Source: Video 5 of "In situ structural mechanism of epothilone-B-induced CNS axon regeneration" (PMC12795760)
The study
The authors grow explants of thalamus from embryonic day 15.5 mouse brains, cut axons with a fine glass micropipette at least 250 µm from the explant centre (axotomy), and use light microscopy and cryo-electron microscopy to study how the cut axons respond to epothilone B (EpoB), a drug that stabilises microtubules.

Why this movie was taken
To follow three components together in one living axon after axotomy in 1 nM EpoB. Live dyes: microtubules cyan (SPY650-Tubulin), actin magenta (SPY555-FastAct), plasma membrane yellow (MemGlow 488); overlapping colours mix towards white. Single panel. The dotted white line is not explained in this caption; in other movies of the paper it marks the axotomy site, so it probably does here. Which side leads to the cell body is not stated. The printed clock runs from 0 to 90 min; the frame interval is not given. Scale bar 5 µm.

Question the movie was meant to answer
What happens to the axon near the cut over time in EpoB, and how are microtubules, actin and membrane arranged there?

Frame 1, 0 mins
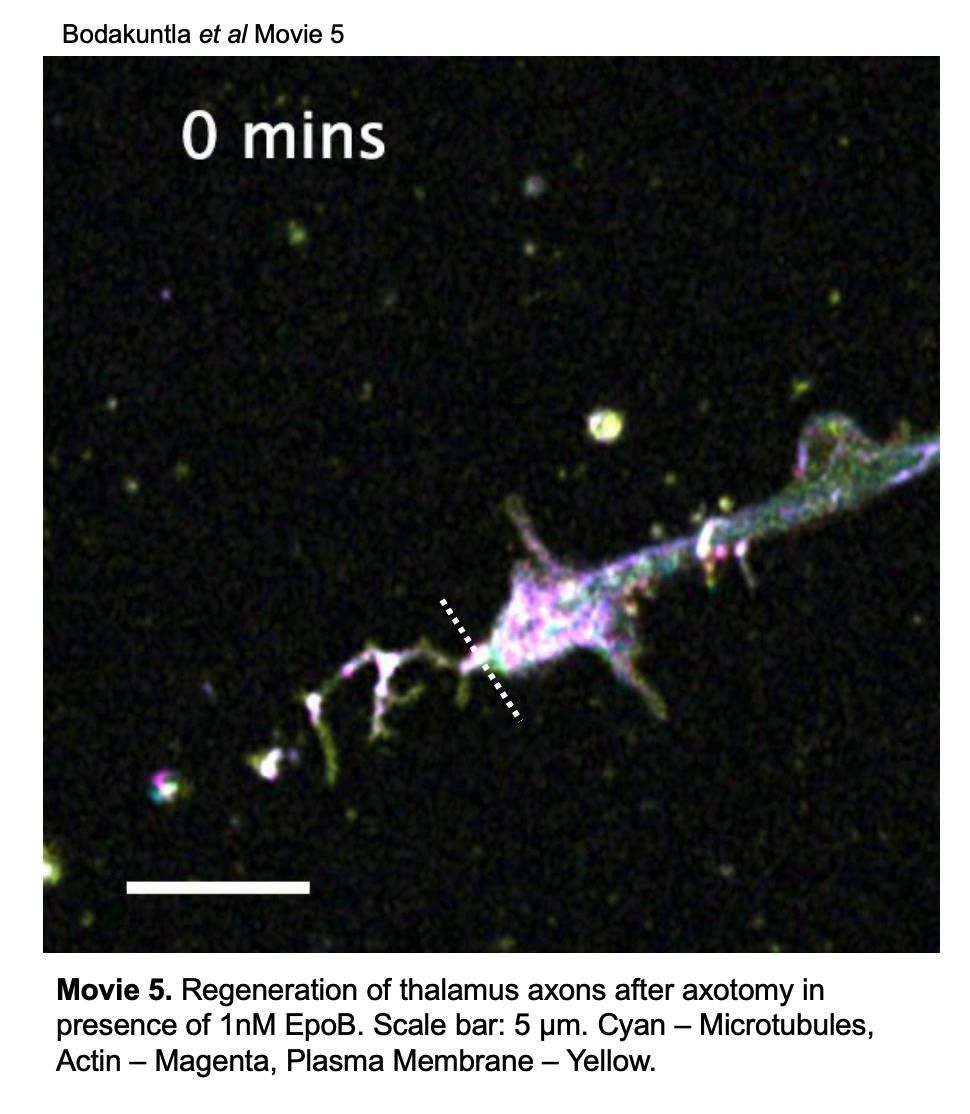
A severed thalamic axon is being filmed as it deals with its cut end. An axon normally relies on a core of parallel microtubules for support and transport, a cortical actin network that drives protrusion at the tip, and a plasma membrane that must reseal after injury and then expand if growth resumes. In other neurons, cutting lets calcium in, which breaks down microtubules and actin locally; regrowth then requires a new growth cone, with microtubules advancing behind actin. EpoB at 1 nM stabilises microtubules, so the movie asks how the three components rearrange when the microtubules resist disassembly.

At clock 0 the axon already ends in a swelling about 3 µm across, just behind the dotted line that probably marks the cut. Actin, tubulin and membrane signals overlap strongly there, while tubulin and membrane are relatively more prominent along the shaft. Thin, membrane-rich protrusions resembling filopodia leave the swelling, so the stump appears resealed and may already be reorganising, though a retraction bulb could look similar. Beyond the line lies only a thin, branched, beaded strand with detached fragments, perhaps remnants of the severed part or trailing retraction fibres. The continuous shaft probably leads to the cell body. Growth cannot be judged from one frame.

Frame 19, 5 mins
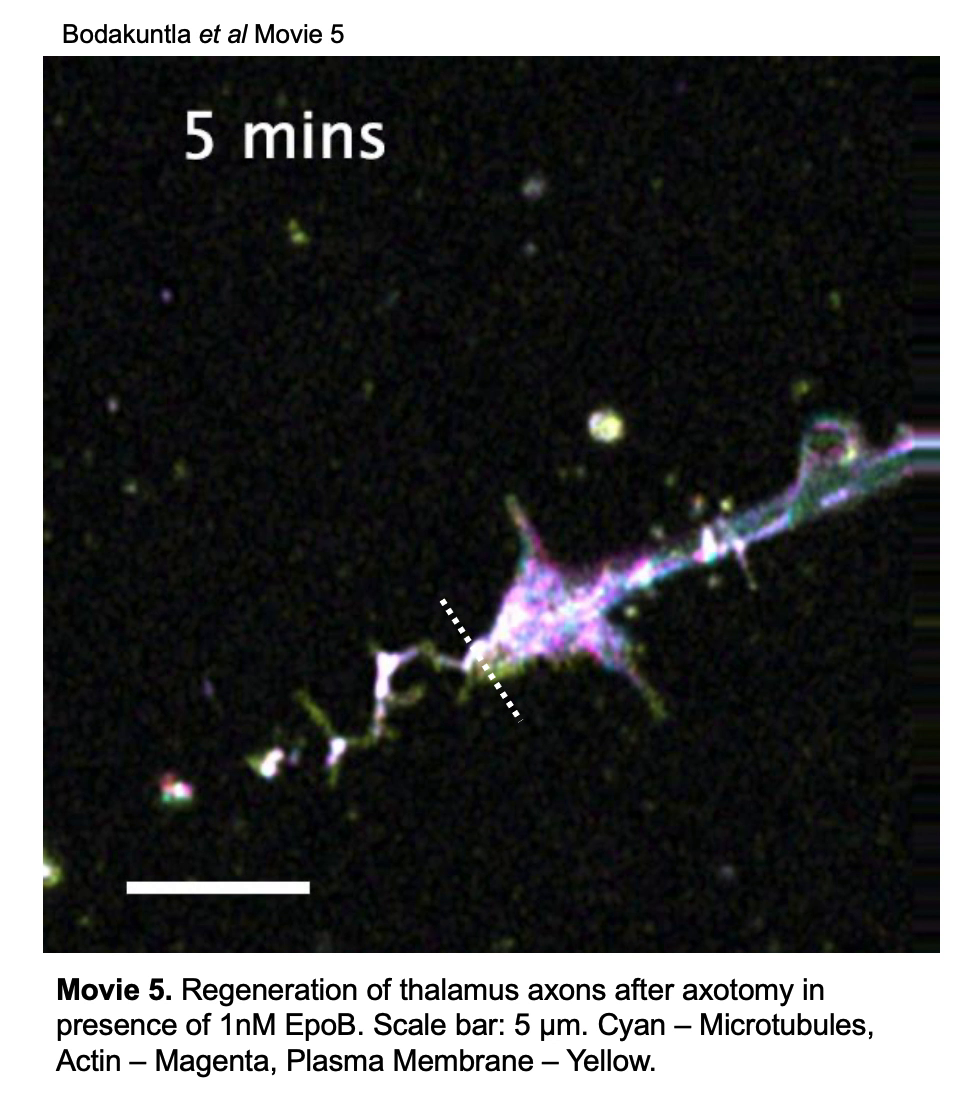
The cut end is reshaping without advancing. Over these 5 min the body of the swelling stays behind the probable cut line, but it pulls into a more angular form, with its two side protrusions now rising from broad, tapering bases rich in actin and tubulin. The protrusion tips barely move, so they are probably anchored to the substrate while cytoskeleton fills or tensions their bases. That fits an early growth cone somewhat better than a rounded retraction bulb, though it does not prove growth.

The neck behind the swelling narrows, and its tubulin and actin signals look more condensed, perhaps from actomyosin contraction around a persisting microtubule core. A faint membrane-rich fringe appears at the cut line, possibly a small new protrusion; movement between channel exposures could also separate the signals.

Beyond the cut, the thin strand changes path and one bead shifts away from the line. It is therefore flexible and only loosely attached, but remnant or retraction fibre remains undecided.

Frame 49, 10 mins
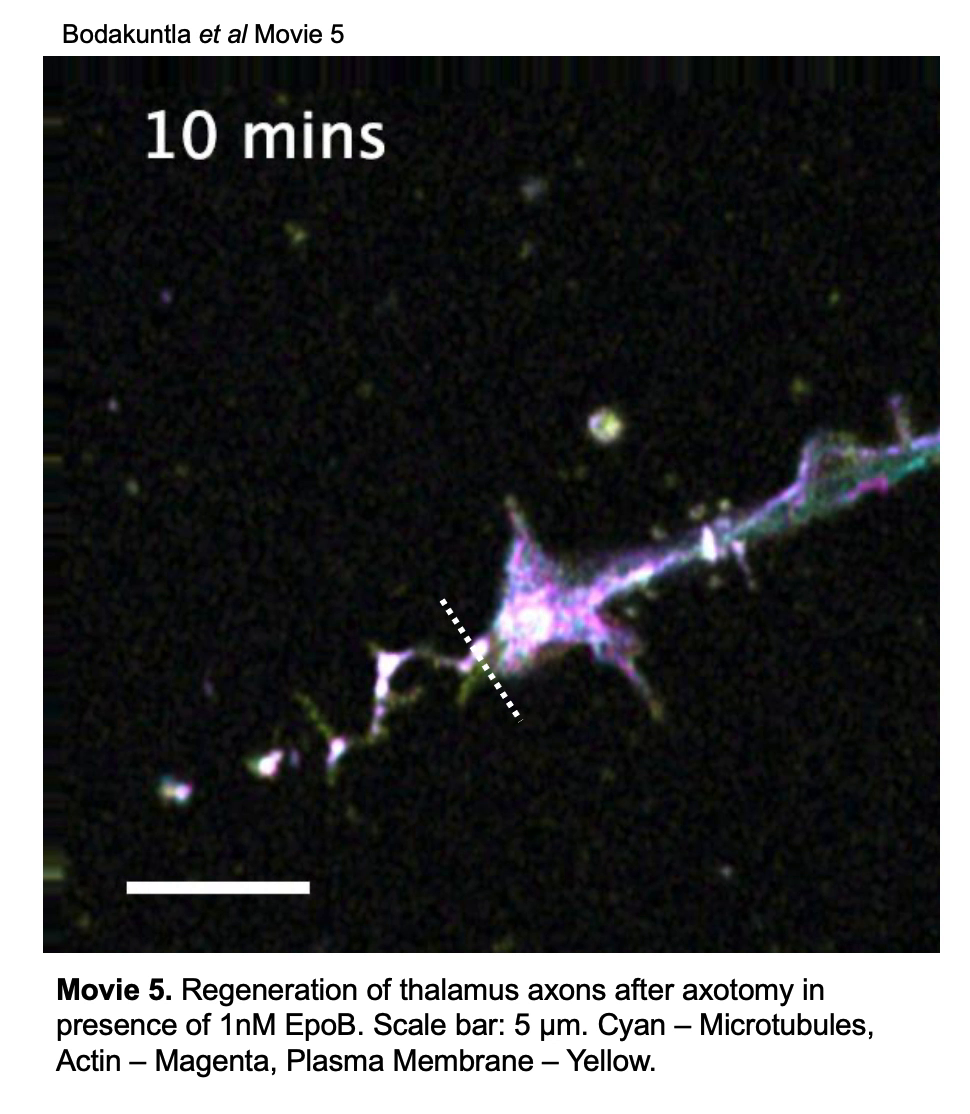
The cut end is still remodelling in place rather than extending. Its swelling pulls inward from the probable cut line and its contents gather into a compact core, where all three signals overlap most strongly. Actomyosin contraction could draw material inward like this, although thickening or a focus change could also brighten the centre.

The two side protrusions keep nearly fixed tips while their shafts carry more tubulin and actin signal relative to membrane, and the rear one gains a small lobe at its base. This supports the earlier idea of anchored protrusions being filled with cytoskeleton, but single microtubules cannot be resolved. At the cut line, the membrane-rich fringe shrinks to a thin process, so it was not the start of sustained advance.

Further back, the shaft's looped membrane bulge flattens while the tubulin signal stays continuous, showing a mobile surface around a persisting core. EpoB may help preserve that core, but this movie has no untreated comparison. The strand beyond the cut barely changes.

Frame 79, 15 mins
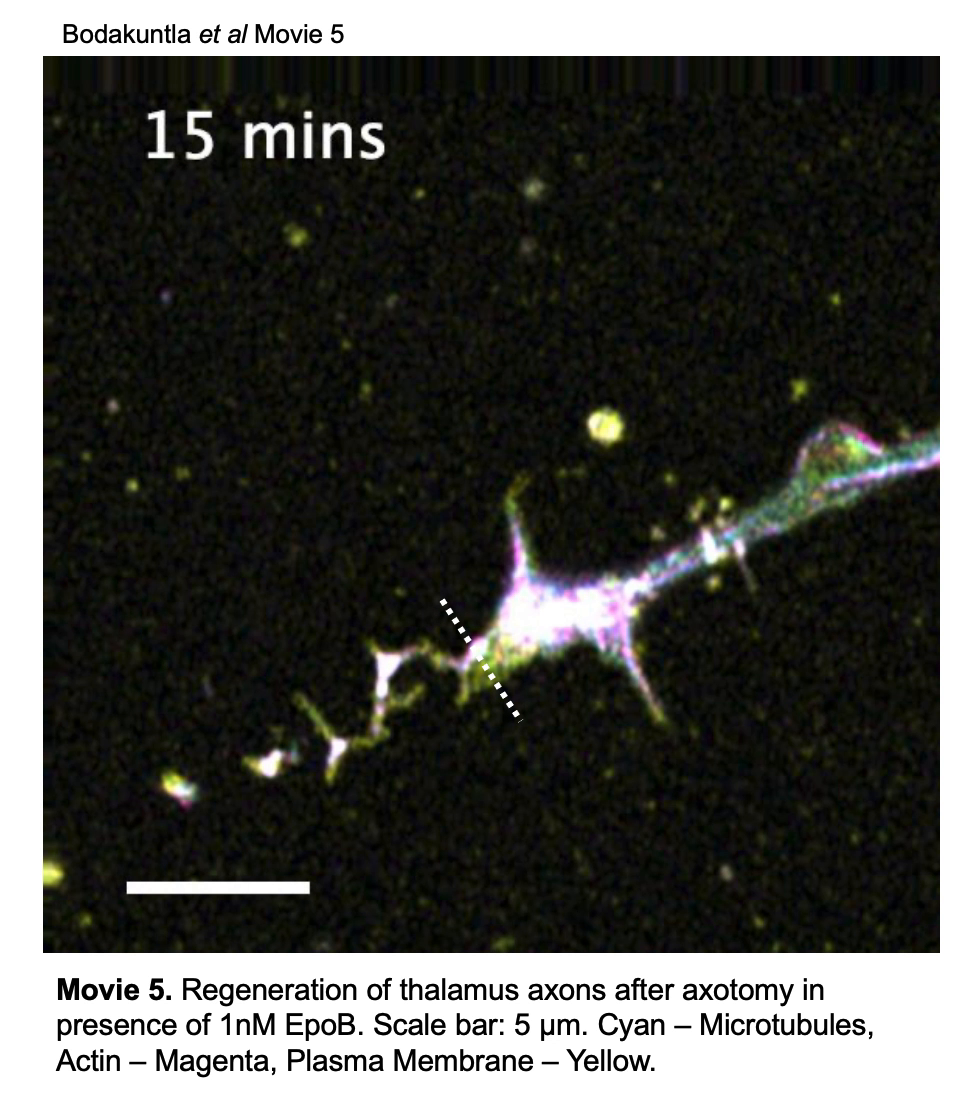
The stump is consolidating: cytoplasm and cytoskeleton draw out of its broad side webs into a thicker body that reaches back into the neck. The front protrusion's triangular base has collapsed to a thin stalk and the rear lobe has merged with the body, while both tips stay nearly in place. So the cytoskeletal filling of these bases noted earlier was transient. Actomyosin contraction between anchored tips could do this, and transported material may also be piling up. All three signals now saturate in the body, much more than in the shaft, which suggests real thickening but hides their arrangement.

The membrane dye is brighter everywhere, background included, so the more visible fringe at the cut line and hooked front tip need not be new membrane. The end has not clearly advanced.

Further back, the shaft bulge rounds up again with an actin-rich rim and a nearby side process disappears, while the tubulin-rich core stays continuous. Actin remodelling therefore continues along the shaft, not only at the cut.

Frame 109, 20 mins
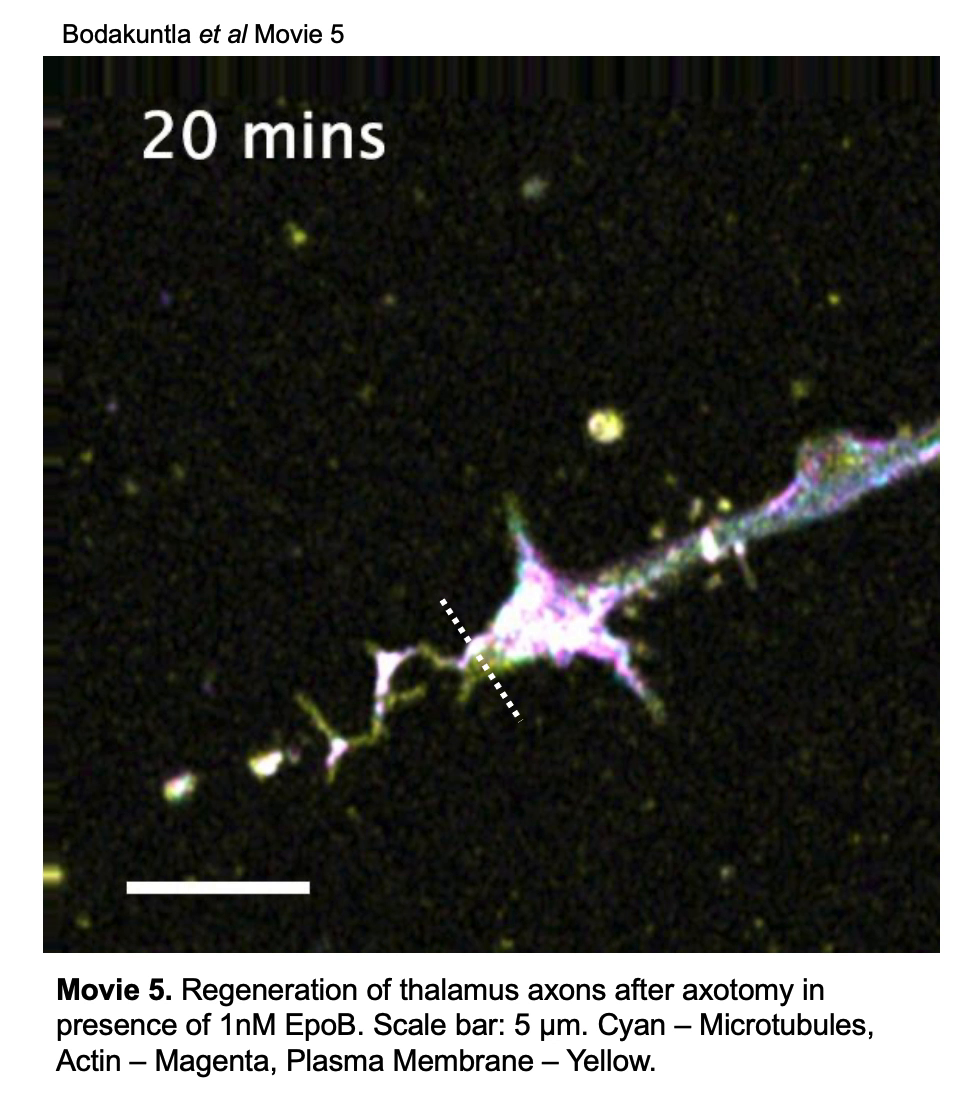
The stump has reversed the consolidation of the last interval: cytoskeleton and cytoplasm spread back out of the neck into the angular end, so the filling of the side bases is a fluctuation, not a one-way step. The front protrusion again rises from a broad triangular base and the rear one from a thick, bent, actin-rich base. Their outer ends stay near their old positions, although the front one loses its hooked tip. Renewed actin assembly or relaxed contraction could do this, with cytoplasm flowing in.

The neck thins as the dense core shifts up to about 1 µm toward the probable cut line, still without clearly crossing it. Tubulin signal continues through the neck, so a microtubule connection probably persists, though individual microtubules remain unresolved.

Along the shaft, the bulge flattens and its actin-rich arched rim gives way to a concave edge toward the stump, again suggesting a mobile cortex beside a more stable core. The strand beyond the cut largely keeps its path, showing no clear outgrowth there.

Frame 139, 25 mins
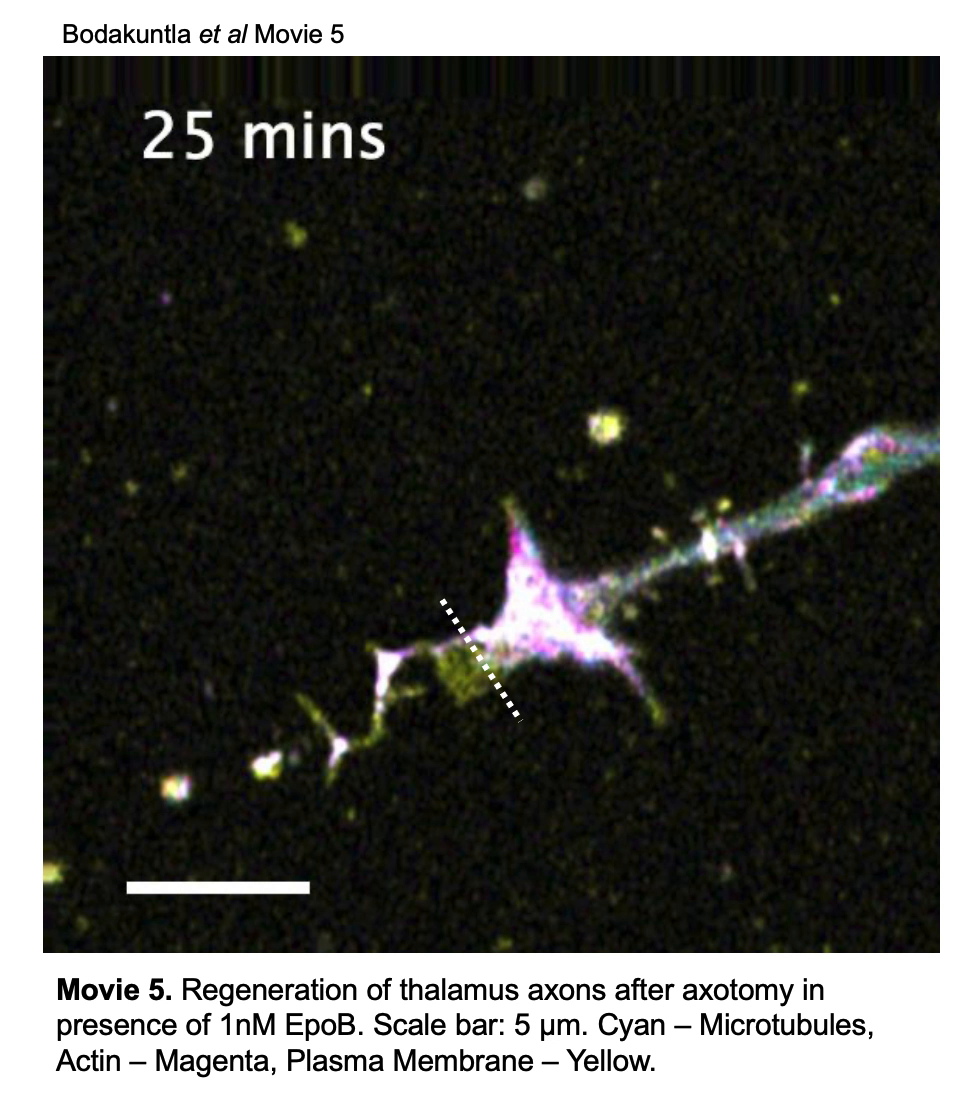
The stump now pushes a surface protrusion past the probable cut line while its dense interior draws back. A dim, rounded, membrane-rich patch about 1.5 µm across replaces the small fringe there. With little tubulin or actin signal, it could be a bleb or a thin veil whose actin is too sparse to detect; a delay between channel exposures could also separate the signals. It is the clearest forward protrusion so far, but not microtubule-supported growth.

Behind it, the body narrows and material gathers toward the side protrusions, with actin enriched along the front one. Contraction could drive this and, by raising pressure, a bleb. The strand joining the stump to the first bead beyond the line straightens and gains actin signal, so it is probably attached to the stump and under tension, making a wholly detached remnant less likely.

The neck thins further but keeps its tubulin signal. The shaft bulge shifts about 1 µm away from the cut, leaving a fine process near its former edge.

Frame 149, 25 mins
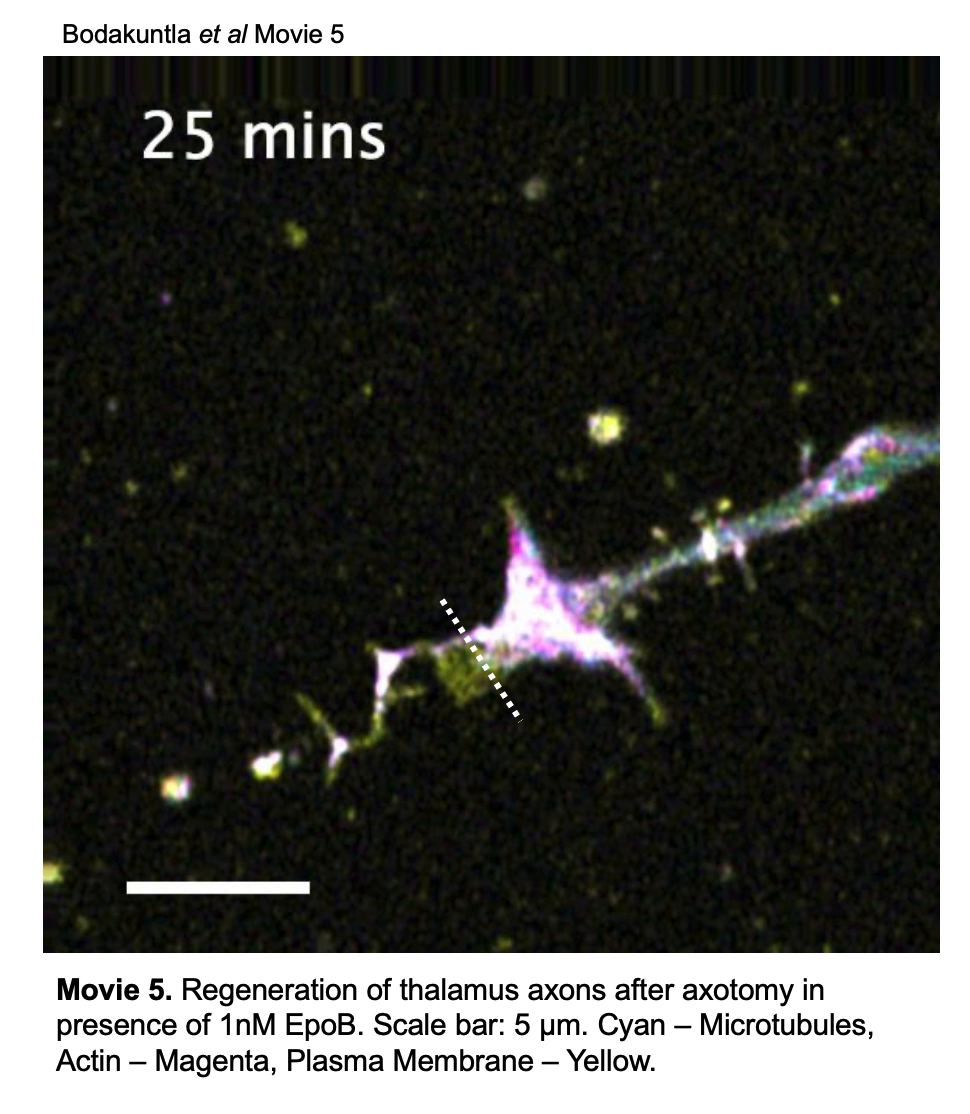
The axon shows no change here: the clock still reads 25 mins and all three signals keep the same pattern, so this is the same time point held on screen. The stillness therefore does not show that the stump has paused, or that the membrane-rich patch beyond the probable cut line is stable. Whether that patch is a short-lived bleb or a veil that cytoskeleton later enters stays open until the clock advances.

The held view does show one detail of arrangement. In the front side protrusion, actin is enriched along the edge facing the cut, tubulin signal lies along the edge facing the shaft, and the tip is mainly membrane. Microtubules may thus reach into the protrusion beside an actin bundle without filling its tip, though movement between channel exposures could produce the same side-by-side separation.

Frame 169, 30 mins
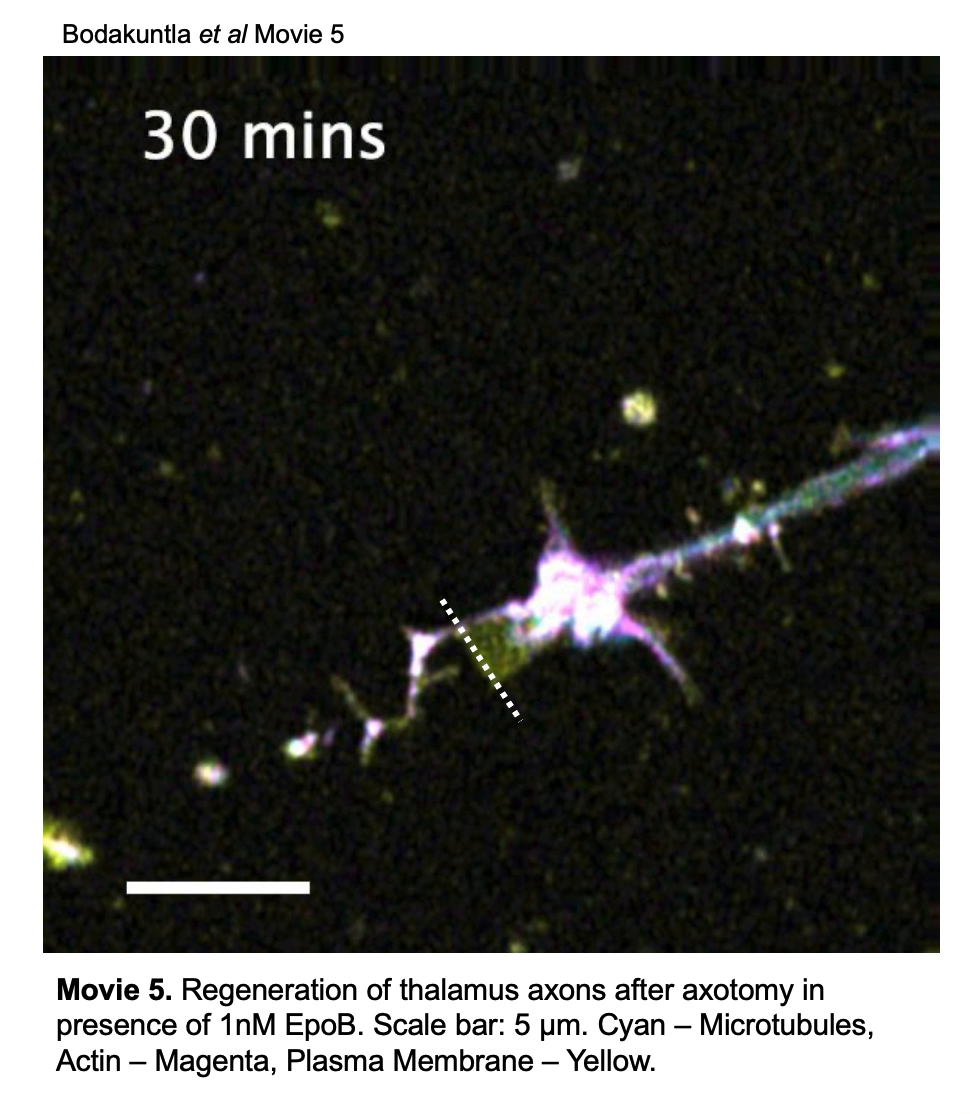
The stump has contracted its body again while keeping the membrane-rich patch at its leading side. The whole field, including separate debris, has drifted about 1 µm but the dotted line has not, so the patch has not retreated behind the cut; earlier position changes judged against that line need the same caution. Relative to the substrate, the patch's outer edge has hardly moved. In other cells blebs usually retract within a minute or two, so lasting to a second time point favours a thin veil, unless a new bleb replaced it. Tubulin signal edges the body at the patch's base without clearly entering it.

The body rounds into dense lobes and the front protrusion's broad base collapses to a stalk, with both side tips still anchored. Actin concentrates at the rear protrusion's base, consistent with renewed actomyosin contraction. The neck is more compact and tubulin-rich, and the shaft bulge flattens, perhaps as cytoplasm redistributes around a persisting microtubule core.

